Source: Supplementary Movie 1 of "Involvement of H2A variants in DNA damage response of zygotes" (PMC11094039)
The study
The authors expose mouse one-cell embryos (zygotes), made by in vitro fertilization, to γ-rays during the G2 phase of the first cell cycle, and test what two histone H2A variants, H2AX and TH2A, do in the response to the damage, using wild-type and deleted zygotes.

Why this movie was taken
It is part of the basic description of irradiation in wild-type embryos; no deleted zygotes are shown. Living embryos were recorded with a CytoSMART Lux2 device. The images are greyscale, with no fluorescent marker. Embryos sit in a grid of round wells, mostly four per well. An opening card outlines the groups: green, WT 0 Gy (top row plus the second well of the second row); red, WT 10 Gy (fourth well of the second row plus the third and fourth rows). The outlines are absent in the last frame. Images were taken every 15 min, stated as 13 to 60 h post-insemination (HPI); the player's clock appears below the picture and is not in HPI. Scale bar 200 µm.

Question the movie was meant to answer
When do non-irradiated and 10 Gy-irradiated wild-type zygotes undergo the first cleavage, and do the two groups differ?

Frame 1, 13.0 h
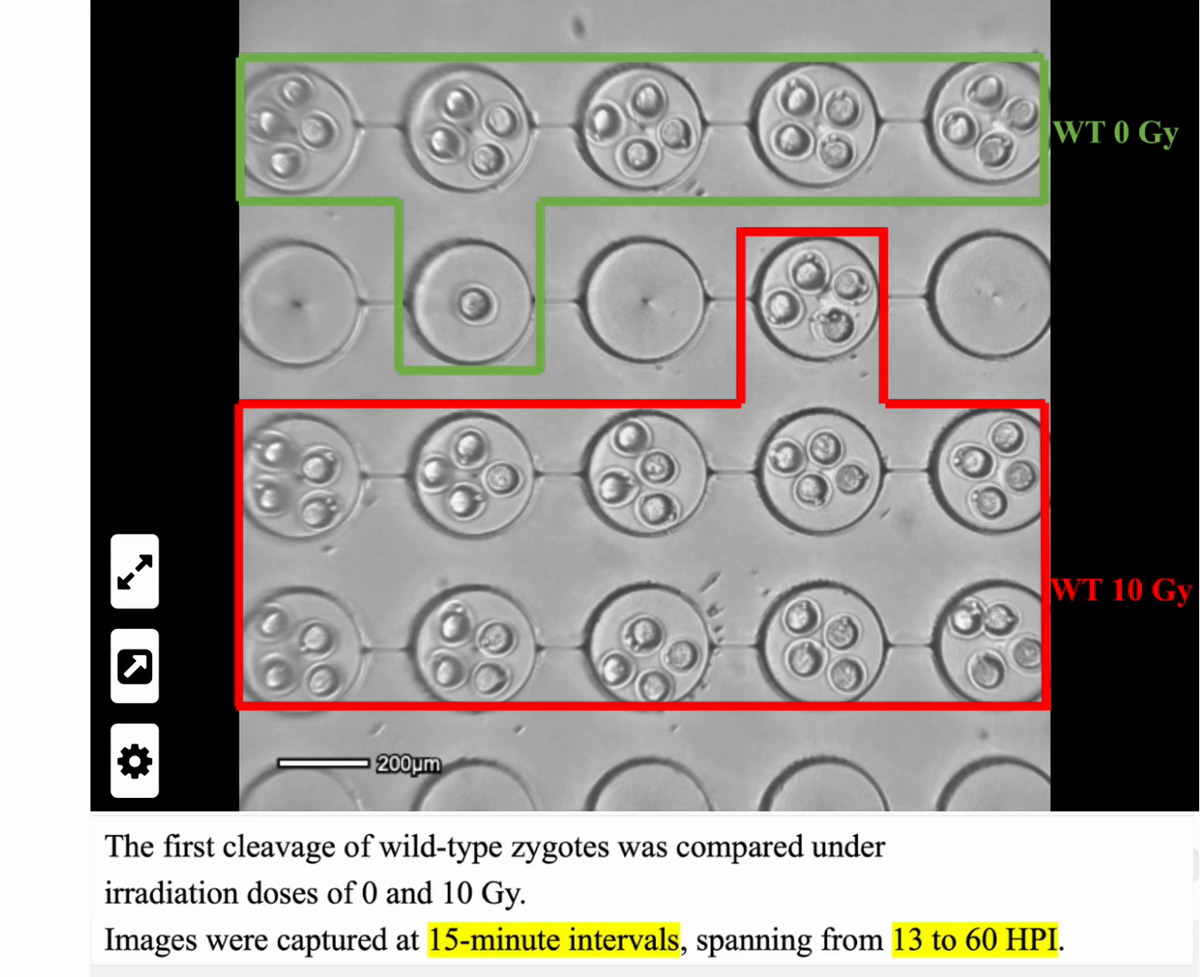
Each embryo here is a mouse zygote, one large cell inside its zona pellucida, with small bodies beside some of the cells that are probably polar bodies from meiosis. In mouse zygotes generally, the maternal and paternal genomes replicate in separate pronuclei, then pass through G2 until cyclin B–CDK1 drives pronuclear envelope breakdown, assembly of the first mitotic spindle and cleavage into two blastomeres, often at about 17–20 HPI. Maternally stored proteins and mRNAs largely run this cycle.

γ-rays given in G2 break DNA that has already been replicated. In other cells, ATM and related kinases phosphorylate H2AX around breaks, and checkpoint signalling through CHK1/CHK2 holds CDK1 inactive while repair proceeds. The wider study asks what H2AX and TH2A contribute. This movie asks the prior question in wild-type zygotes: does 10 Gy delay or block first cleavage?

At 13 h, nearly all embryos in both groups appear to be uncleaved single cells, with no clear cleavage furrow or pair of equal blastomeres, as expected before first mitosis. The irradiated zygotes look broadly like the controls, so any damage has not visibly disrupted the cells. Pronuclei and DNA breaks cannot be resolved here, so G2 and checkpoint activity are inferred from the timing and treatment.

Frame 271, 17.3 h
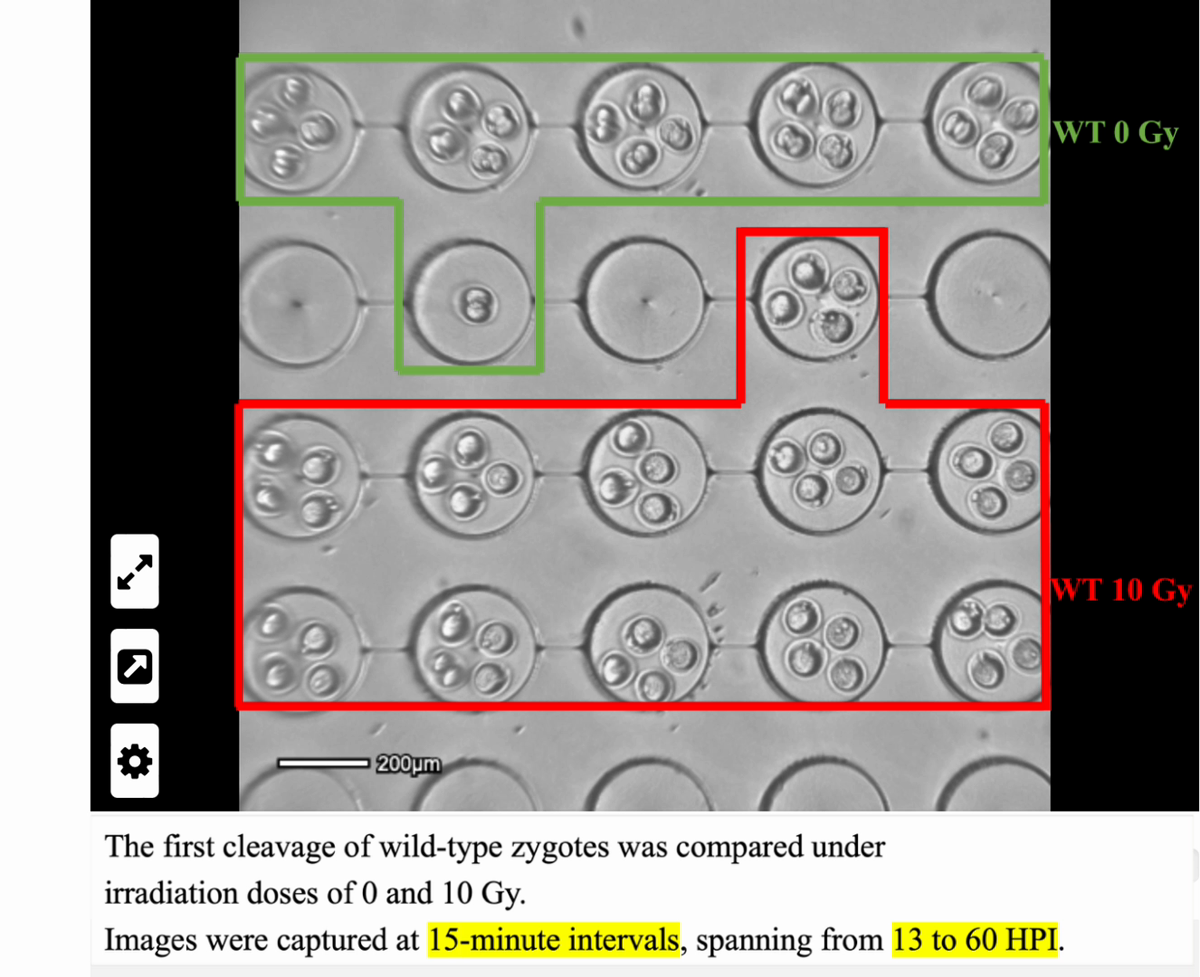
The unirradiated zygotes have gone through first mitosis and cytokinesis, while nearly all the 10 Gy zygotes are still single cells. The 21 controls change from one cell to two blastomeres within about 90 minutes of one another, between roughly 14 and 15.5 h; the solitary one is round at 14.4 h and has two equal blastomeres by 15.1 h. This near-synchrony fits a shared maternal cell-cycle programme that started at insemination. An actomyosin ring presumably divides each cell within its zona, splitting the egg cytoplasm without growth. Cleavage is earlier here than in some other mouse IVF work, where control zygotes finished first mitosis near 20.5 HPI (PMC7505953), so strain or culture probably sets the pace.

The irradiated zygotes keep their outlines and do not collapse, so early death is an unlikely reason for the lack of cleavage. The simplest explanation is a G2 checkpoint holding CDK1 inactive around unrepaired breaks. An arrest within mitosis would look similar here, because neither pronuclear breakdown nor spindles can be resolved. The hold is already leaking: one irradiated zygote in the bottom row's second well has two blastomeres by 17.0 h, about two and a half hours after the controls.

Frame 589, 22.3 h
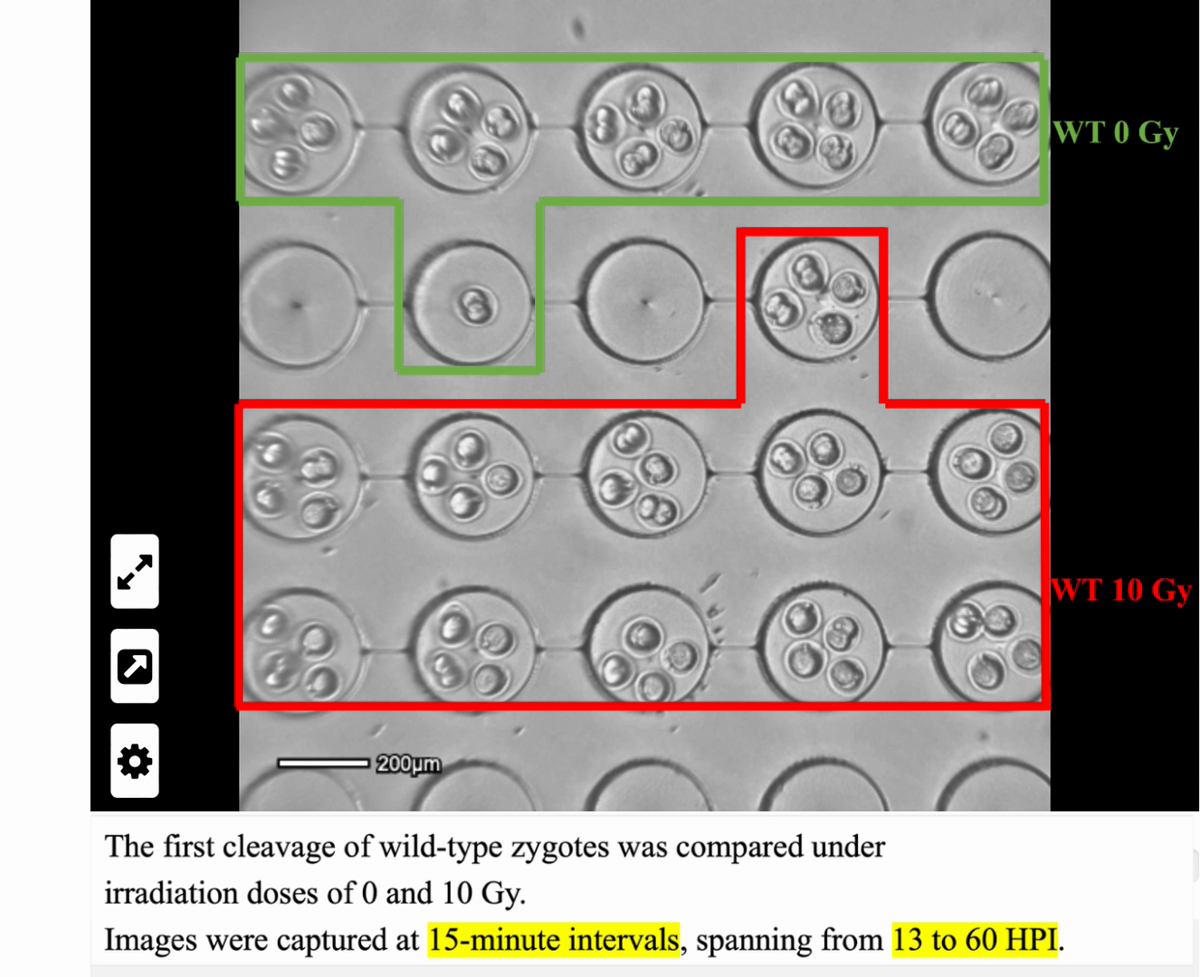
Irradiated zygotes are now escaping the arrest and cleaving, so for them 10 Gy has delayed first mitosis rather than blocked it. About 19 of the 44 have divided by 22.3 h, roughly a third of these judged from end-on or blurred views. About nine divide at 17.4–18.5 h, four more at 19–20.5 h and another four at 21–22 h, next to neighbours that are still single cells. They lag the controls by about 2.5 to 7.5 hours. This spread suggests that each zygote is released individually, probably when its remaining damage signal falls low enough for CDK1 to reactivate. In other cells, PLK1 helps drive this recovery, and cells can also enter mitosis with breaks still unrepaired, so cleavage does not show that repair is complete. One embryo in the third row's fourth well has two clear blastomeres by 17.5 h but looks rounder by 22 h, either because the furrow regressed or because the blastomeres turned.

The controls remain at the two-cell stage, with no clear second cleavage. That fits the long second cycle of mouse embryos, when major zygotic genome activation normally occurs.

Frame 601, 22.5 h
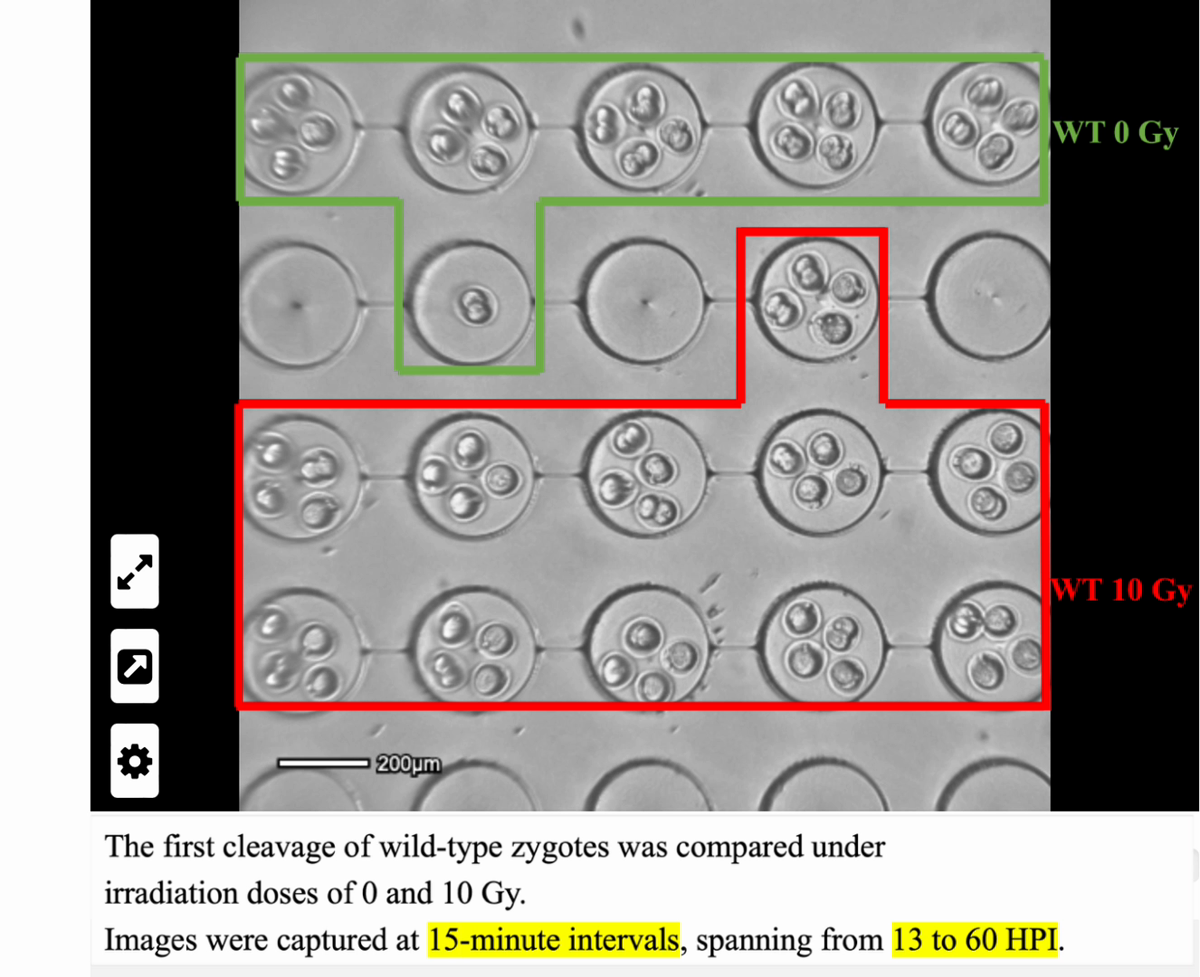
No embryo clearly changes state over these roughly 12 minutes. The irradiated zygotes that have cleaved keep their paired blastomeres, the rounded ones show no new furrow, and the controls stay at the two-cell stage. This is about one acquisition interval, so the stillness says little about whether the remaining zygotes are permanently arrested. It fits release from arrest as an occasional event in single embryos rather than a wave across the group.

Cleaved and apparently uncleaved irradiated embryos still share wells, and therefore medium and temperature. The difference between them probably lies within each zygote, such as its break load, repair progress or exact position in G2 when irradiated. The uncleaved cells also keep intact outlines, so they are probably still held by the checkpoint rather than dying, although a two-cell embryo seen end-on can pass for a single cell.

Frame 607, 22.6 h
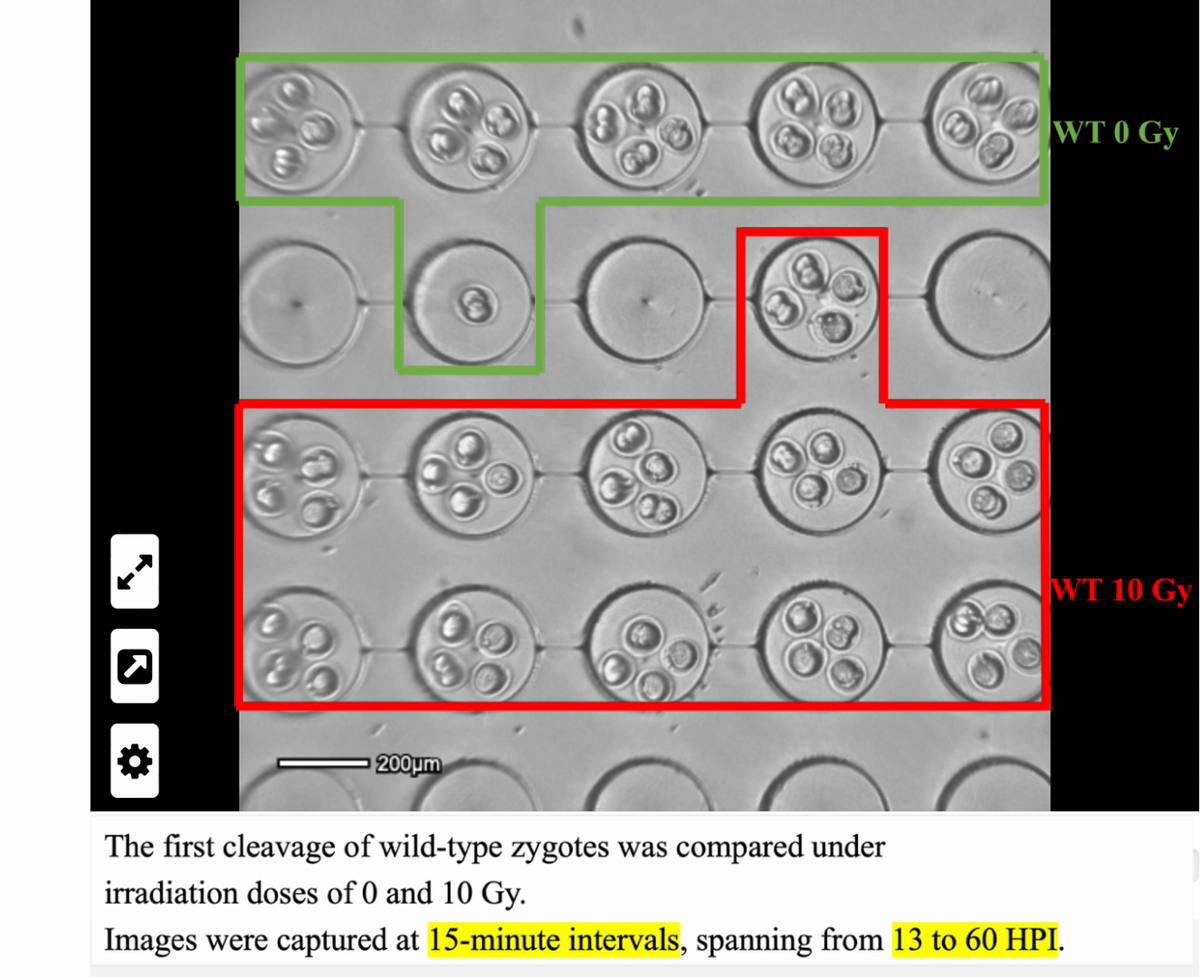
No embryo, irradiated or control, changes its cleavage state here. The irradiated two-cell embryos keep both blastomeres, their rounded neighbours show no new furrow, and the controls remain largely two-celled. By the frame-derived times this step is shorter than the 15-minute acquisition interval, so the two frames may hold little or no new biological information.

The stillness therefore cannot separate a lasting checkpoint arrest from a delay about to end. CDK1 activity could also be rising in a rounded zygote without any sign at this resolution, because the outline changes clearly only when the furrow cuts in after anaphase. The delayed two-cell embryos are at least holding their division for now, with no blastomeres visibly fusing back together.

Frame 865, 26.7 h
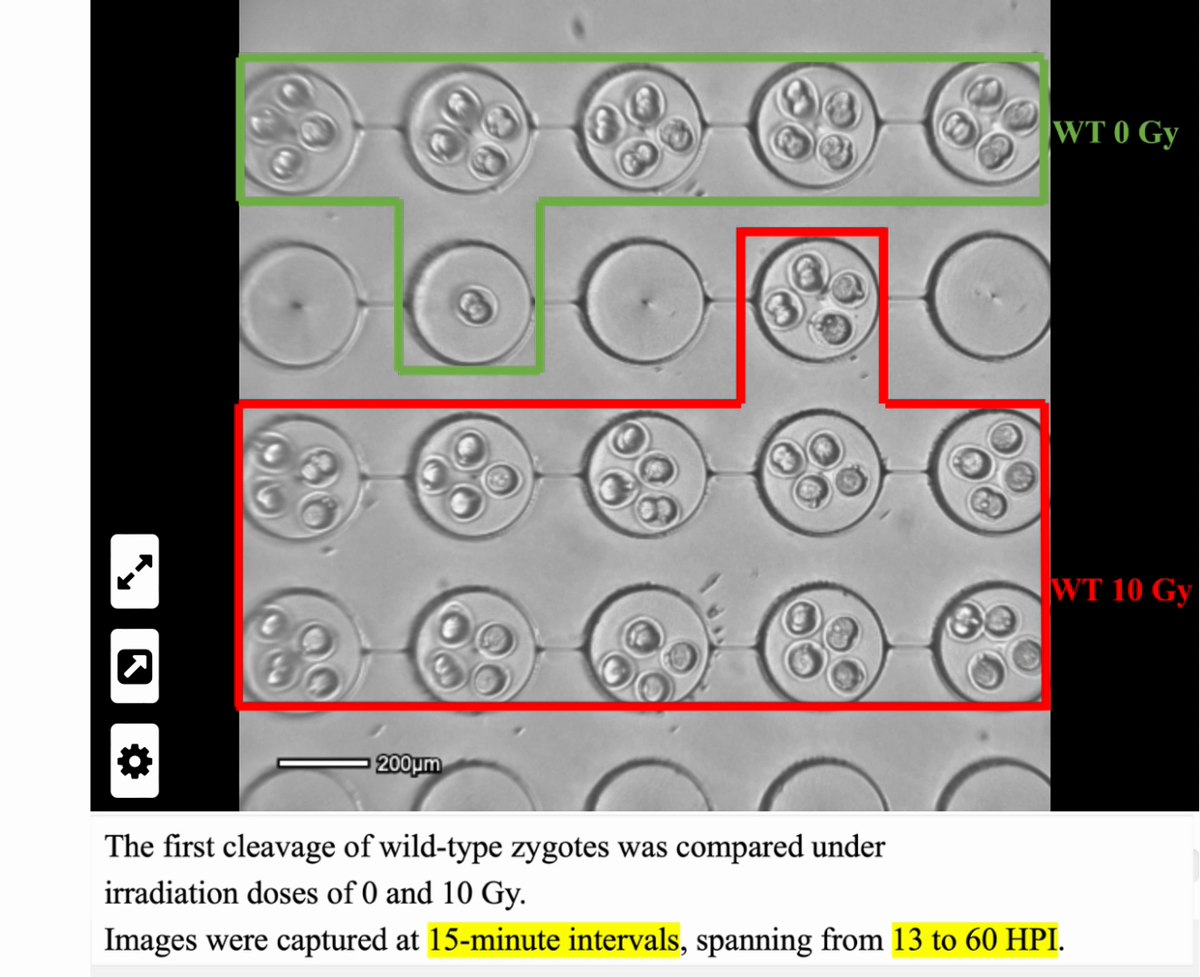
Release from the arrest has paused: over about four hours, no irradiated zygote completes a new first cleavage. This window is long enough to mean more than the earlier brief stillness, since about 19 zygotes divided between 17 and 22 h. The zygotes best able to repair or tolerate their breaks have probably already gone, leaving a more strongly held remainder. A common timer that must come round again before the rest can enter mitosis is another possibility. Some of the round cells could also be unfertilized eggs or two-cell embryos seen end-on, so not every one need be checkpoint-arrested.

One irradiated embryo, which showed two overlapping outlines until about 24 h, looks more like a single rounded cell from 24.7 h. Its blastomeres have probably turned within the zona, though refusion after incomplete cytokinesis cannot be excluded.

The controls remain two-celled about 12 hours after cleaving. In mouse embryos generally, the second cycle lasts roughly 20 hours, mostly in G2, so this is normal interphase rather than arrest.

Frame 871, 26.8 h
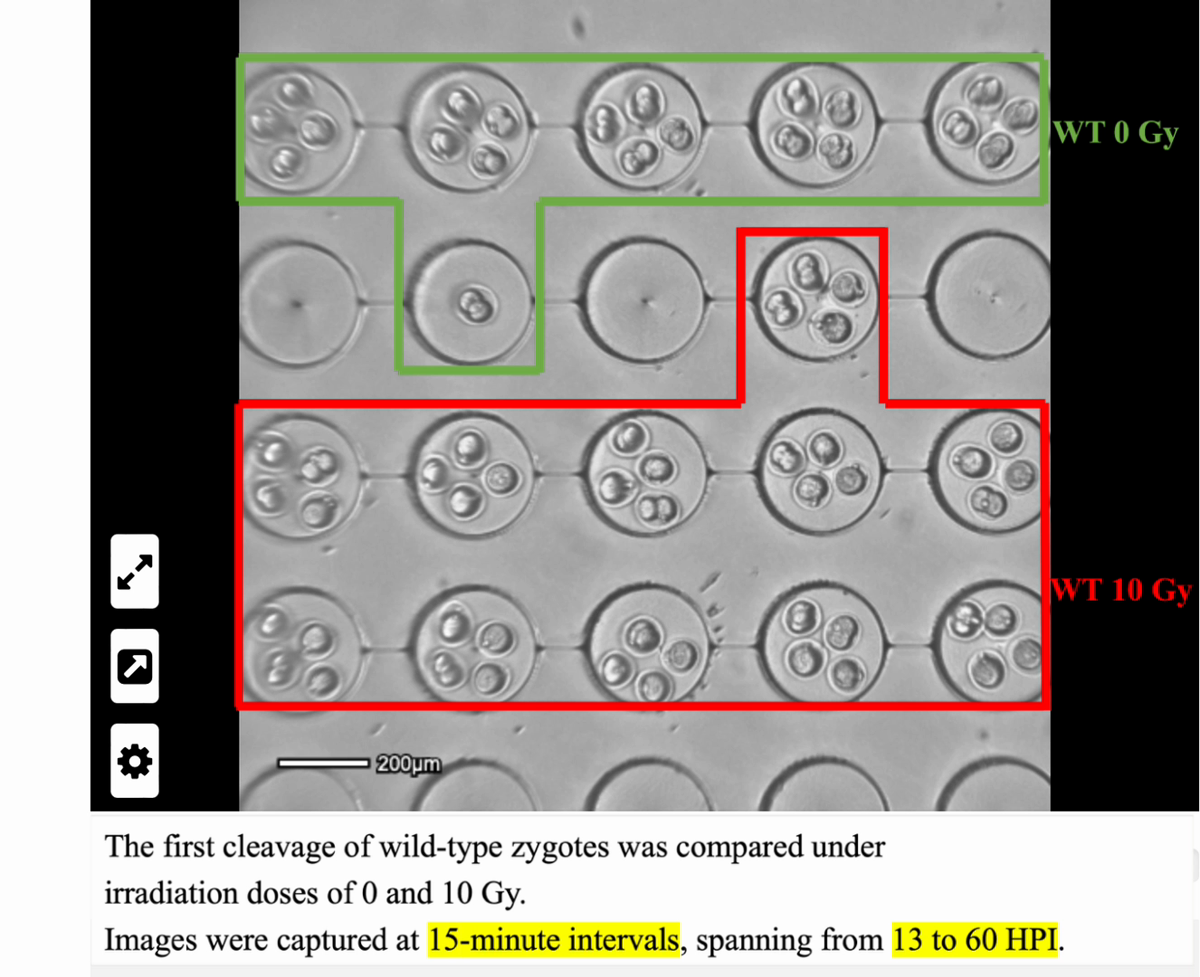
No embryo in either group changes its cleavage state over this step, which is again shorter than one acquisition interval. The irradiated embryos that divided late keep their paired blastomeres, the rounded ones cut no new furrow, and the controls stay two-celled. The pause in release therefore continues, but these few minutes add little evidence that the remaining zygotes are permanently blocked.

Most of the rounded irradiated cells also keep smooth, intact outlines, with no new fragmentation or collapse. One in the second-row well is coarse and granular, shrunken within a wide perivitelline space, which suggests poor health, although it already looked so at 13 h. Cells held before mitosis by low CDK1 activity would keep smooth outlines like the others, and stored maternal products could sustain them for hours without division. Several have small bodies at their edge in both frames. These are probably polar bodies, so they should not be counted as blastomeres or read as damage-induced fragments.

